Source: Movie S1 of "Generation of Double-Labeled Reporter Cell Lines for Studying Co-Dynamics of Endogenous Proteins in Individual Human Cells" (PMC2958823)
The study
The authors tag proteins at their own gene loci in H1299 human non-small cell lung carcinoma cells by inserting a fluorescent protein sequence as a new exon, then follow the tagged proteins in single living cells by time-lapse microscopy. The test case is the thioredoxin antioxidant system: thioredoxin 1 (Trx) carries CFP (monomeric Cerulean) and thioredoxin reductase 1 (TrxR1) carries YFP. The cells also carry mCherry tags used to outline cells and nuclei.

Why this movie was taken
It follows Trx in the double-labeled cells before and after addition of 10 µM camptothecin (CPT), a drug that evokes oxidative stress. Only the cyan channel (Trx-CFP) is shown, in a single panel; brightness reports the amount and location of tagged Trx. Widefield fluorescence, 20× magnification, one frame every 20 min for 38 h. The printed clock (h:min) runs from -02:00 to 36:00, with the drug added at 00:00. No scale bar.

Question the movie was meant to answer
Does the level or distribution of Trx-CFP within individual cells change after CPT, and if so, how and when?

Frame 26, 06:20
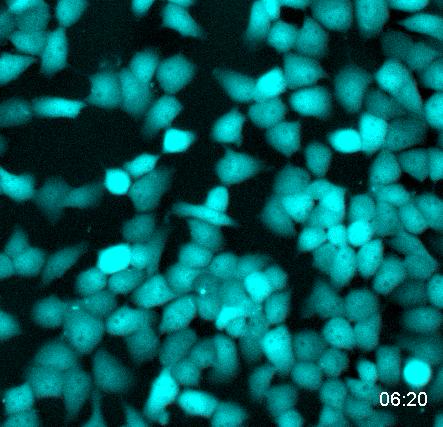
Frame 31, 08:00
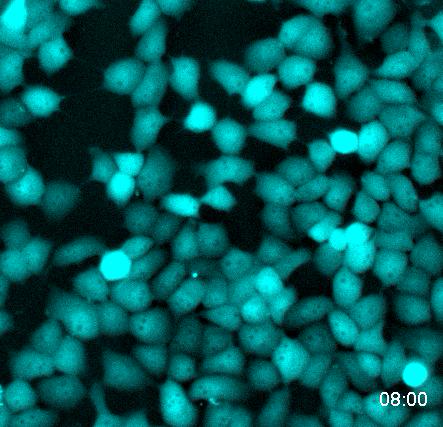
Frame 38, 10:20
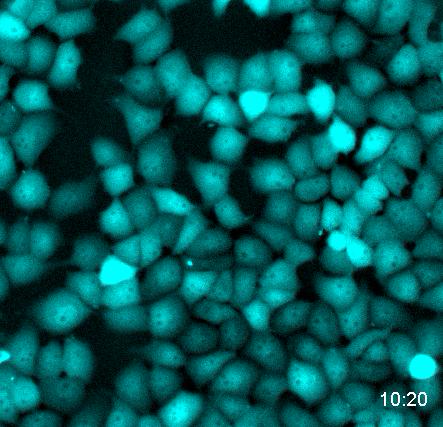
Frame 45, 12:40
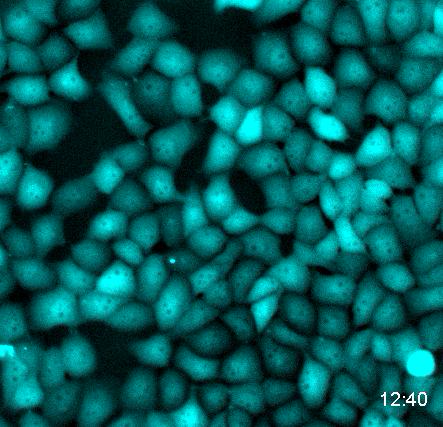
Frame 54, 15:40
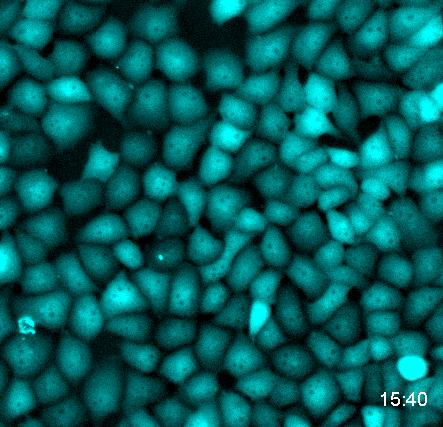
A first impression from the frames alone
TrxR1 becomes nuclear hours before Trx accumulates, and Trx barely follows. My earlier companion-channel measurements put the TrxR1 nuclear-to-perinuclear ratio at about 1.3 at 08:00 and 2.0 at 15:40, while Trx over the nucleus rose only about 14%. Trx-CFP in these frames stays diffuse, with a slightly brighter centre that thinning rims could produce. The enzyme and its substrate therefore seem to follow different timetables. Nuclear TrxR1 may recharge Trx already there, without extra Trx import (inference).

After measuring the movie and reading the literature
Reductase enters nuclei strongly; thioredoxin's share changes little
In one field of drug-treated cells the enzyme thioredoxin reductase gathers in every tracked nucleus, while its partner thioredoxin shifts far less but on about the same schedule, a difference in size that the original paper already plots.

Thioredoxin reductase (TrxR1) recycles thioredoxin (Trx), so whether they enter the nucleus together under stress matters. The first reader proposed that TrxR1 arrives hours before Trx, which barely follows. The companion movies show the same field, so both proteins were measured in the same cells.

The timing claim fails first. Of 31 tracked cells with measurable half-times for both ratios, Trx was later in 8 and earlier in 23; population half-times were 12.0 h for Trx and 13.3 h for TrxR1. Untracked nuclear totals do show Trx lagging, but following the same cells leaves only a small lag at 14-20 h and equal gains by 24 h. Late Trx brightening is partly a whole-cell rise, with growing saturation.

The amplitudes hold. TrxR1's nucleus-to-ring ratio climbs from about 1.0 to 1.25 at 8 h, 2.01 at 15:40 and 2.3-2.4 later; Trx goes from 1.46 to 1.45, 1.74 and 1.8. TrxR1 changes more than Trx in 43/43 tracked cells. After 6 h much of that ratio change is cytoplasmic loss: the yellow ring halves while nuclear level stays nearly flat.

Is the small Trx change import? Trx outruns mCherry, also subject to thinning, in only 14/43 cells. Simulated 20% nuclear addition doubles the step at the nuclear edge, simulated thinning leaves it unchanged, and the real frames show no increase. I infer mostly geometry up to 16 h. Against this, the mCherry step drifts down unexplained, Trx follows TrxR1 beyond what mCherry predicts (partial correlation 0.69), Trx's area-corrected share rises by 25 h, and untagged Trx rose in the paper's stained cells. Modest import remains possible.

The source paper states the gap, 2-fold against 1.5-fold, and plots it through time in Figure S4A, with repeats in other clones in S5 and a mock control in Figure 4B. It stresses correlated timing and itself suggests that nuclear TrxR1 keeps Trx reduced in place. The nearest other paper opened reports the same pair entering nuclei under an HSP90 inhibitor.

So the numbers are right and mostly known, the timing story is not supported by the ratios, and recharging is untested. With one field and no inert or mock control, the open question is narrow: does Trx itself enter the nucleus before 16 h?

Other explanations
1) Parallel entry, with Trx smaller in amplitude. For: Figs 4, 5, S4A, S5, S6; partial correlation 0.69; half-times not later. Against: no growing Trx edge step; spike mismatch. About 40%; can add to geometry.
2) TrxR1 first, Trx hours later. For: untracked nuclear totals lag, tracked totals lag slightly at 14-20 h. Against: only 4/31 cells have a Trx ratio half-time at least 1 h later; the late Trx rise is whole-cell. About 10%.
3) TrxR1 leaves or is lost from cytoplasm rather than being imported. For: ring falls to 0.52 with nuclear level nearly flat after 6 h, field YFP falls to ~0.86 by 15.7 h. Against: nuclear amount rises to 1.26 in tracked cells. Relative loss and import are not separated here; affects cause, not the gap.
4) TrxR1 change is only thickness or optics. Against: same masks, 43/43 above Trx, 42/43 above mCherry, sharp nuclear edges. Below 2%.
5) Misregistration, saturation or display scaling. Offsets constant, saturated cells dropped. Below 3% for the gap; matters for late Trx.
6) Nuclear TrxR1 recharges resident Trx: untestable here.

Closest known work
NEAREST: PMC2958823 (source, opened): same cells; 2-fold versus 1.5-fold enrichment and correlated timing, in-situ recycling proposed; differs in concluding both translocate in concert.
NEAREST OTHER: PMC5341406 (opened): same laboratory, HSP90 inhibitor; TXN and TXNRD1 nuclear entry after 20 h, and the same stated for camptothecin (citing Cohen 2008, not opened). No amplitude comparison in the passages read.
PMC3869934 (passages only): TRX-1 moves to the nucleus in HeLa after SNAP or H2O2 through ERK/TXNIP; TrxR1 not followed in those passages.
PMC3078150, PMC4180949: search abstracts only; stress-related nuclear Trx1.
Karimpour 2002: title only, in a check's reference list; a lead.
LEFT AS NEW: only the thickness-controlled hint that Trx may not be imported before ~16 h in this field.

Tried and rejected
Claimed TrxR1 lead: not found in ratio half-times (Trx later in 8/31). Untracked nuclear totals suggested a Trx lag; tracking the same cells shrank it. Ring distance varied; gap unchanged. Edge-step test checked with a spike-in and simulated thinning: it detects a 20% addition and ignores simulated thinning, but it does not explain the falling mCherry step, so it is not proof. Nuclear share gives Trx x1.19, not the paper's 1.5; my territories are Voronoi cells clipped at 22 px, so not directly comparable. Not run because no data exist: mock field, inert CFP, confocal, redox blots.

